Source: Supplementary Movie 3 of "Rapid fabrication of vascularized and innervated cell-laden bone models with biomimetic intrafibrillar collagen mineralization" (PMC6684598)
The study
The authors embed human bone marrow-derived mesenchymal stem cells (hMSCs) in a 3D type I collagen gel. For 3 days they bathe it in medium rich in calcium and phosphate with milk osteopontin, a protein that guides mineral deposition in the collagen. They then study the cells in this bone-like matrix.

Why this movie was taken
It is live imaging of hMSCs in the mineralized gel; Supplementary Movie 4 is the comparison in osteoinductive medium. This file is taken to be the mineralized sample from its caption number and file order; no label in the frames confirms it. It is a single panel of 10 frames: a grey image, probably transmitted light, overlaid with a magenta signal. The available text does not say what magenta reports. The frame interval, total duration and culture day are not given. A 50 µm scale bar is mentioned for the related supplementary figure, but none is visible in the frames seen.

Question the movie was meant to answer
How do the embedded cells behave over time, in position and shape, inside the mineralized matrix?

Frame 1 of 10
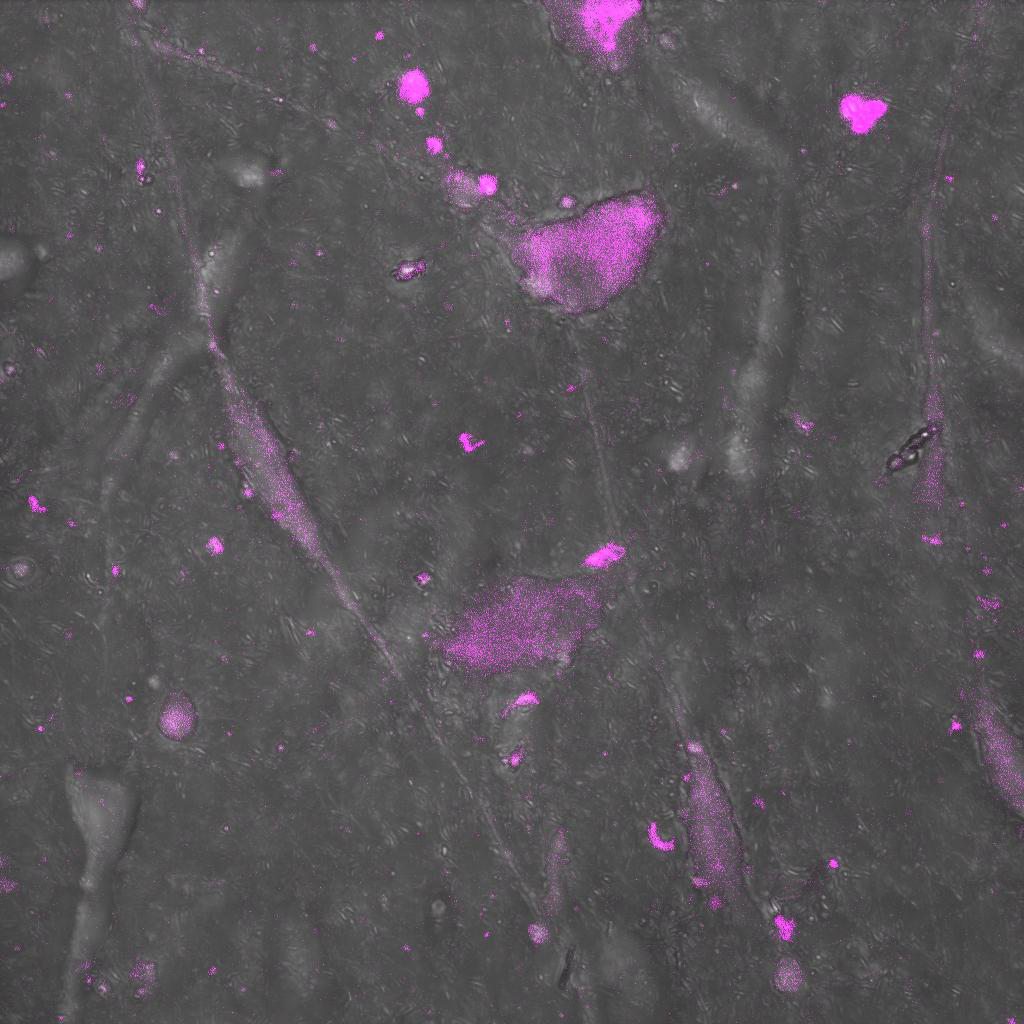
Human mesenchymal stem cells are living inside a collagen I gel that, if this is the mineralized sample, has been loaded with calcium phosphate under the guidance of osteopontin. Stem cells in such gels typically grip fibrils through integrins, pull with actomyosin and extend protrusions between the fibres, so their shape reflects a balance between traction and the matrix's resistance. Mineral inside the fibrils should stiffen them and make them harder to remodel; the movie asks whether cells held this way can still move and change shape.

At the start, the cells have already spread in three dimensions. Several are slender spindles, and one sends hair-thin processes from both poles across several body lengths of finely textured matrix. Two others have broad, compact bodies, perhaps because they are contracted or lie differently in the gel. Ghostly elongated cells lie above or below the focal plane, where their lack of signal may only reflect depth.

The unidentified fluorescent label fills cell bodies, and a dimmer patch in the brightest compact cell may be its nucleus, suggesting a largely cytoplasmic signal. Small, intense bodies between cells could be cell fragments, vesicles or label bound to mineral. One frame cannot establish viability or movement.

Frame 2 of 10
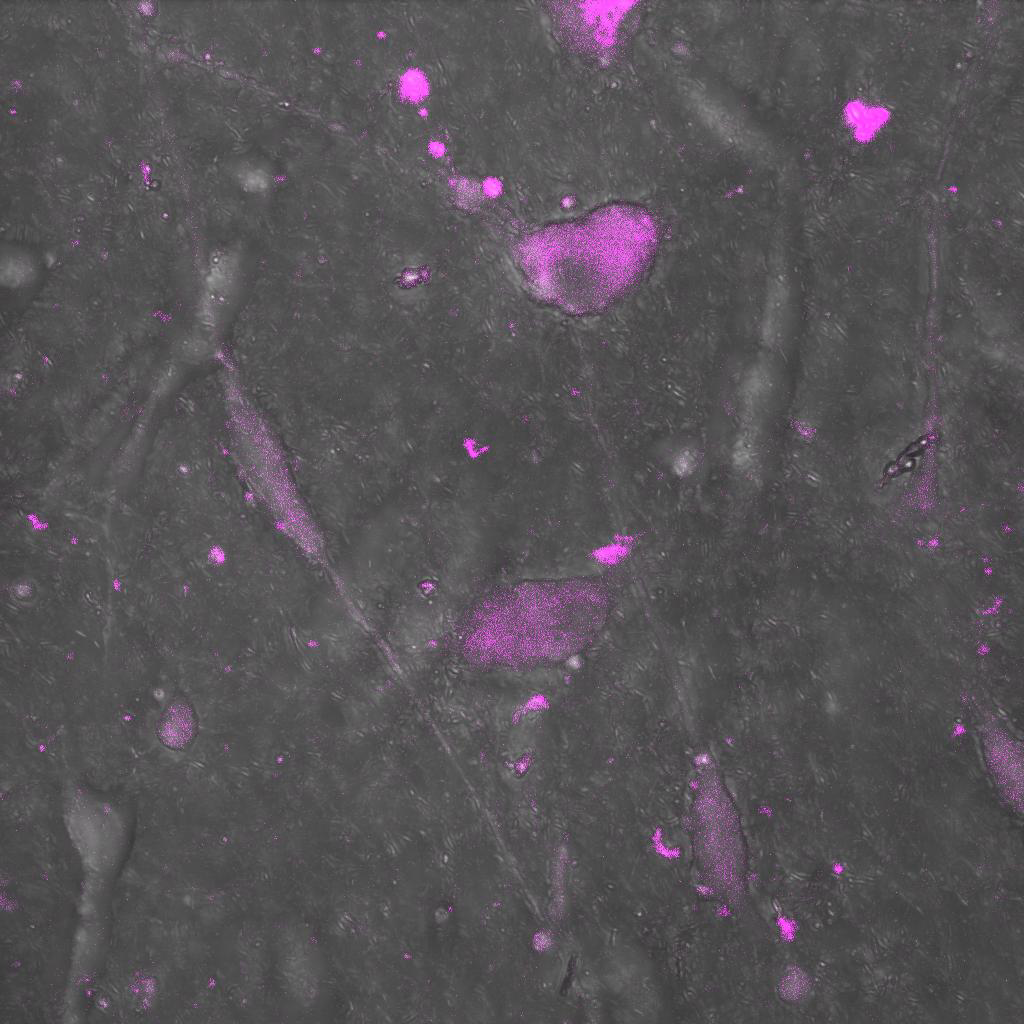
The two compact stem cells are drawing in their margins while staying in place, so cells in this matrix can still reshape. The brighter one loses its pointed corner and jagged edge for a smooth, rounded outline, and the one below it pulls in its tapered end. Actomyosin contraction, with local release of adhesions to the fibrils, is the likely cause, although a slight change in focal depth could also sharpen these edges. The label-poor oval in the brighter cell is now clearer, supporting its reading as a nucleus.

The long spindle cell keeps its body and one trailing process, while its opposite process loses its outline and remains only as a faint labelled line. Because that line still runs its former course, the process has probably slipped out of focus rather than retracted; the deeper cell beside it became sharper, as a focus change would allow.

Particles near one side of the field shifted further than those elsewhere, suggesting that the gel deformed slightly as well as drifting. Cell traction could do this, but so could settling.

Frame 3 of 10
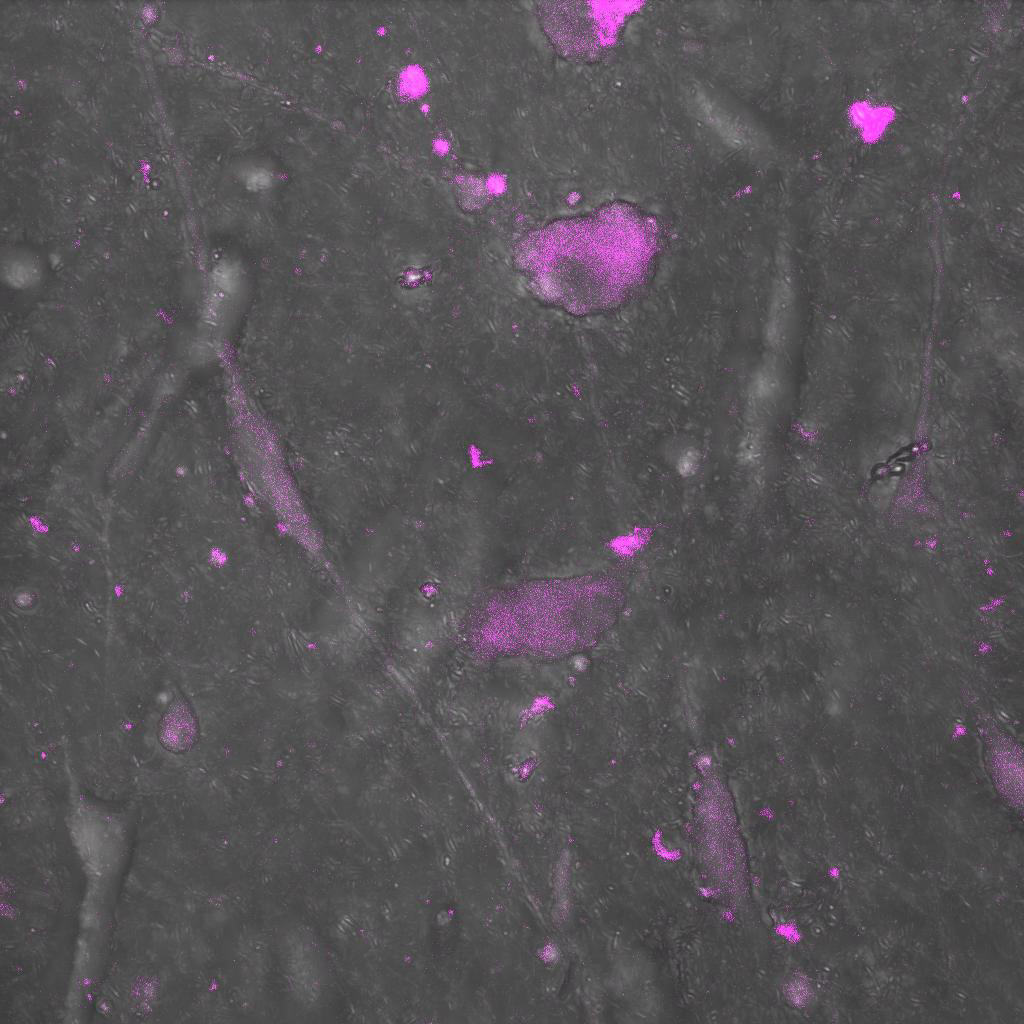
The brighter compact stem cell has reversed last interval's smoothing, so its margin is cycling between drawing in and pushing out rather than steadily rounding up. It now bulges in several small rounded lobes while its body and nucleus-like oval stay put. These could be blebs, where pressure from cortical contraction pushes membrane outward, or short actin-driven ruffles; the frame spacing is too coarse to say which.

The cell below extends the end facing away from the long spindle cell. The intense body beside that tip moves the same way, further than most nearby particles, so it is probably attached to the cell or to matrix the cell is deforming. A small rounded cell or fragment keeps a teardrop shape.

The deep, unlabelled cell at the spindle's upper pole loses its drawn-out end and becomes rounder, which could be contraction or a turn through the focal plane. The spindle process passing it regains its outline, so focus did change. At the field edge, another labelled cell now lies to one side of a large intense body it had surrounded, having pulled away from it or shifted in depth. The compact cells and the spindle remain in place.

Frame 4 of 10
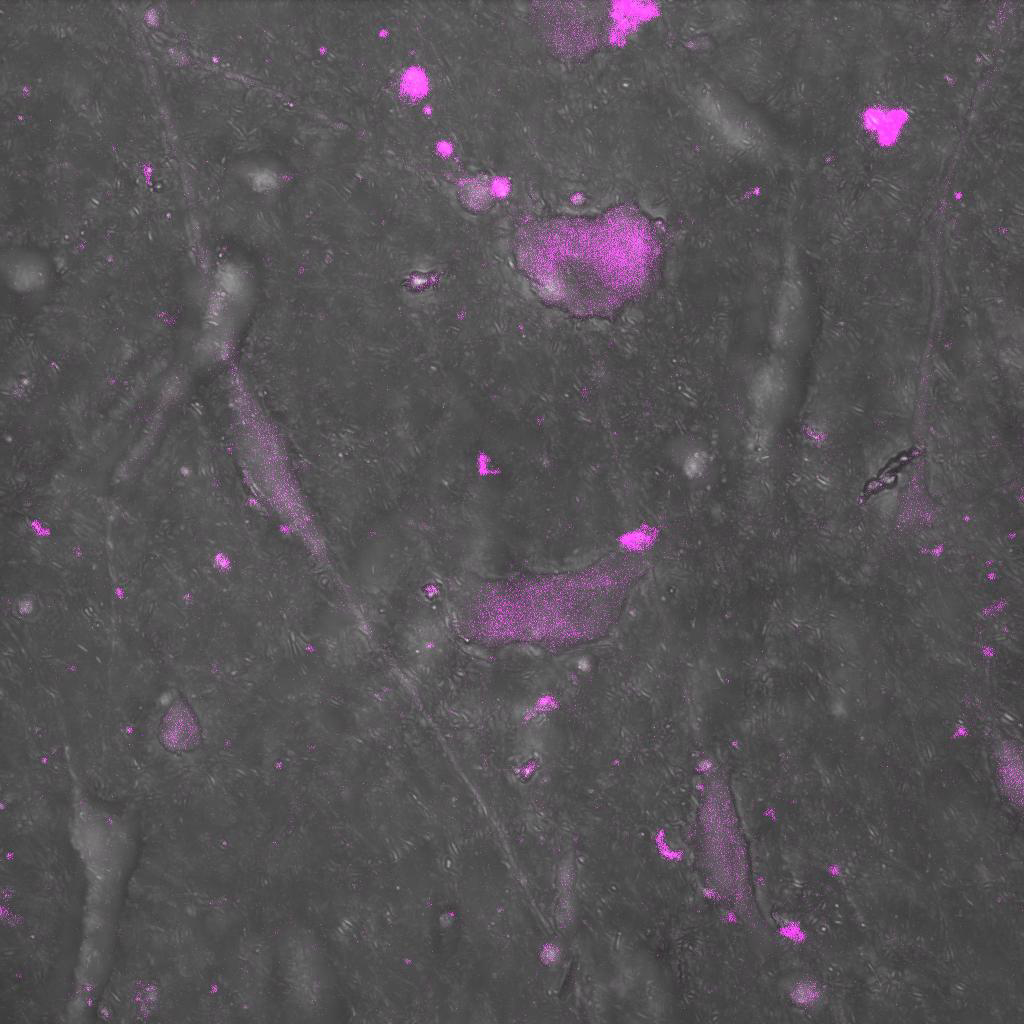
The stem cell beside the long spindle is now stretching, probably by pushing protrusions between fibrils and gripping them. Its body becomes longer and flatter as the tapered end extends to the intense body at its tip, and the opposite end also edges outward. That intense body again moves outward along the cell's axis, differently from nearby particles, which strengthens the idea that it is attached to the cell or to matrix under traction.

The brighter cell keeps remodelling in place. Its many small lobes give way to one broad lobe beside a shallow notch, as expected if the cortex contracts in one stretch and yields in another, while the nucleus-like oval hardly moves.

Matrix landmarks on the far side of this cell from the long spindle shift clearly, but those near the field edges barely do. Such uneven displacement cannot be simple drift, so the gel is deforming locally. Cell pulling is plausible; settling remains possible. The long spindle is essentially unchanged.

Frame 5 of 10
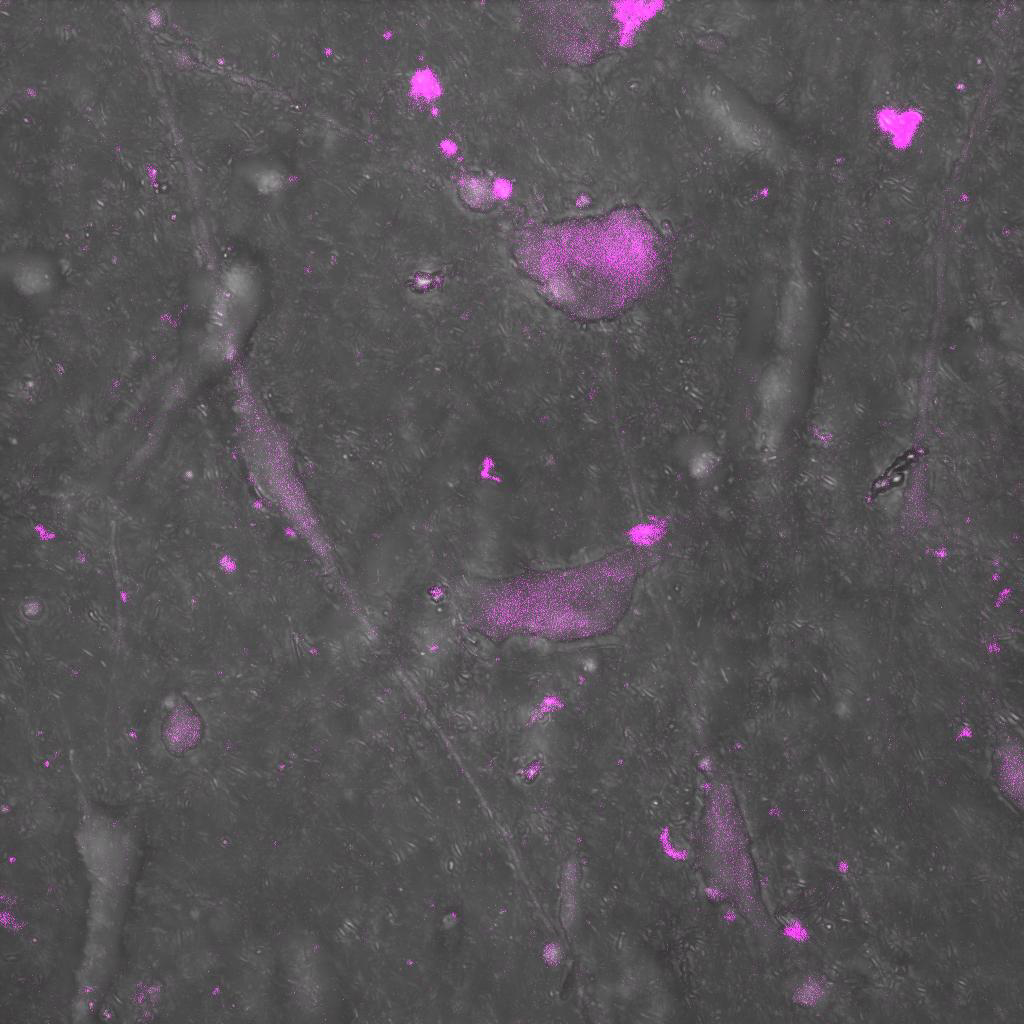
The stem cell beside the long spindle moves from stretching to drawing up its rear: the blunt end nearest the spindle pulls in and the lower margin lifts, while the tapered tip holds its gain. These shifts exceed those of nearby particles, so the body is edging toward its tip. Front grip followed by actomyosin-driven release at the rear would do this, although one interval does not establish migration. The intense body stays at the tip and moves slightly against its neighbours.

A hair-thin strand running from below the brighter cell to that tip is clear again. It was plain at the start of the movie and had almost disappeared since, so focus has probably returned to it; it could be a cell process or a fibre under tension.

The brighter cell fills its notch and smooths its lower edge, again reversing its shape in place. Matrix on its far side keeps shifting, but away from it, so simple inward pulling by this cell is a poor explanation; released tension, another cell's pull or settling fits better.

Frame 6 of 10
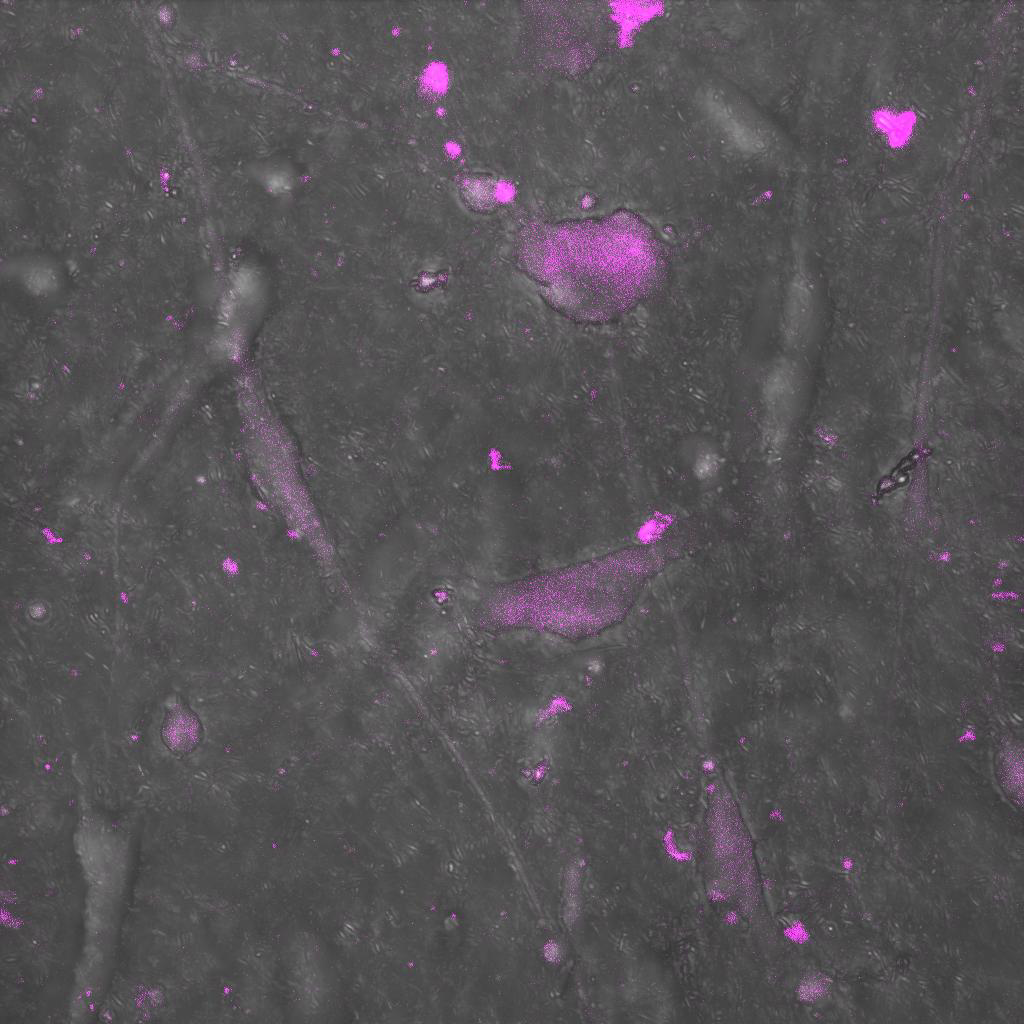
The stem cell beside the long spindle is carrying its body forward into the region it gripped earlier. Its rear narrows and draws in further than the particle next to it moves, while the part just behind the leading tip thickens, giving a tapered outline. A second interval in the same direction strengthens the case for slow, contraction-driven advance, although the net gain is well under a cell length. The intense body at the tip also moves outward, but a particle in the gel nearby moves at least as far, so this step cannot be credited to the cell's pull.

The brighter cell holds its place and makes only small edits to its edge, with a bump on its upper side and a new indentation near its nucleus-like oval.

The long spindle's labelled taper fades short of its thin trailing process, which persists beyond. Because the gap is hazy and the fine strand above the advancing cell also fades, a change of focus is likelier than retraction.

The gel still shifts unevenly.

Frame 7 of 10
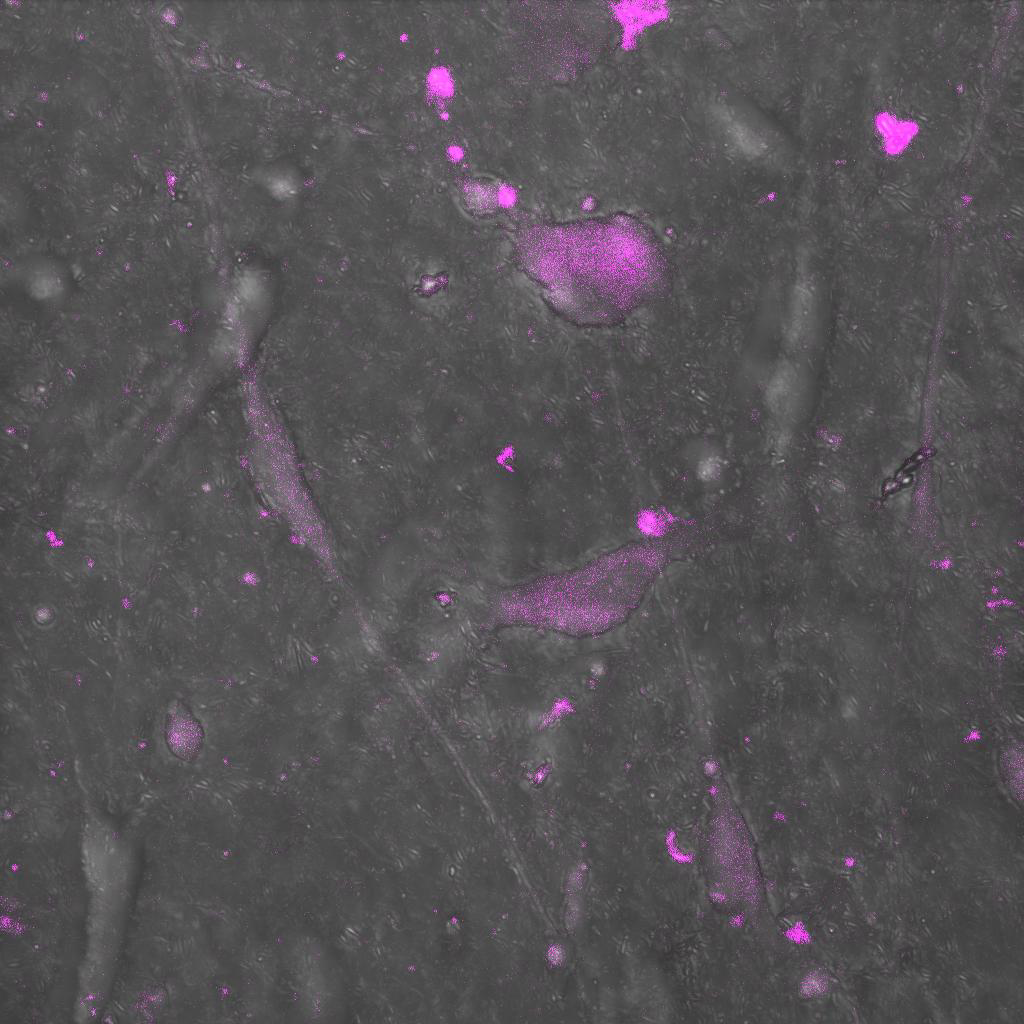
The stem cell beside the long spindle keeps advancing for a third interval. Its rear narrows and pulls in while the particle behind it barely moves, and its tip pushes a faint, broader extension past the intense body. Protrusion at the front with actomyosin contraction at the rear remains the best explanation. The intense body slips slightly backward relative to the tip and changes outline, so it is not rigidly carried by the tip, which weakens the earlier idea that its motion reports traction.

The brighter cell stays in place, flattening its upper bump and smoothing the indentation near its nucleus-like oval, another reversible edge change.

Faint label reappears in the gap between the long spindle's taper and its trailing process, supporting a focus change over retraction.

One small intense body near the spindle moves several times further than its neighbours. Some particles are therefore probably loose in gel pores or moved by unseen processes, making them unreliable gauges of gel deformation.

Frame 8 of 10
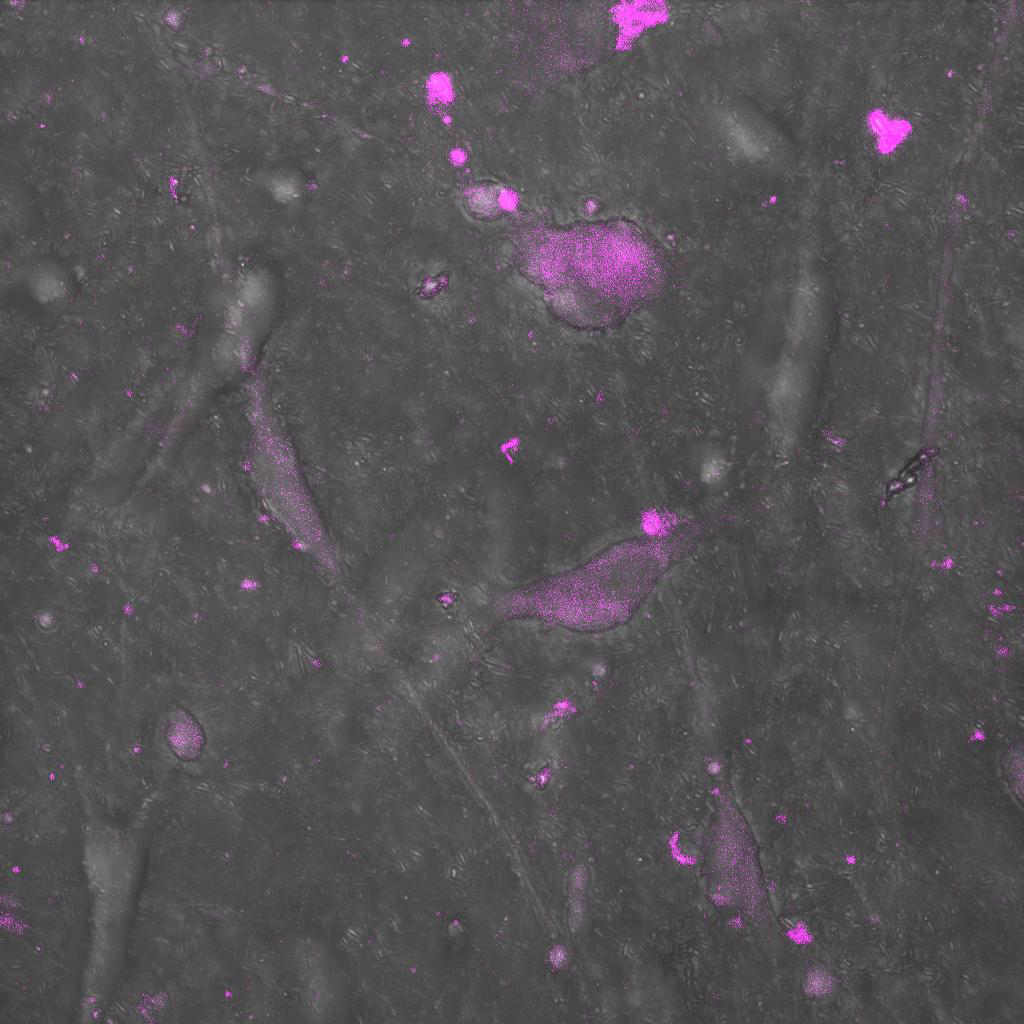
The stem cell beside the long spindle continues its front-forward, rear-inward shift for a fourth interval. Its rear draws out into a thin tail that is still held behind, while most of the body gathers ahead of it and the tip broadens past the intense body. Rear contraction outpacing adhesion release would produce such a tail. A label-poor oval is now clearer in the front half, probably the nucleus lying forward, although a small focus change could also expose it.

The brighter cell keeps its position, but its edge turns scalloped again, with a notch reopening beside its nucleus-like oval. The small teardrop-shaped cell or fragment loses its point and becomes oval, so its shape change is reversible too.

The upper part of the slender cell process at the far side and a large intense body near it shift toward the brighter cell, while particles nearer that cell move slightly the other way. That fits local gel compression, whose source is unclear. The long spindle is essentially unchanged.

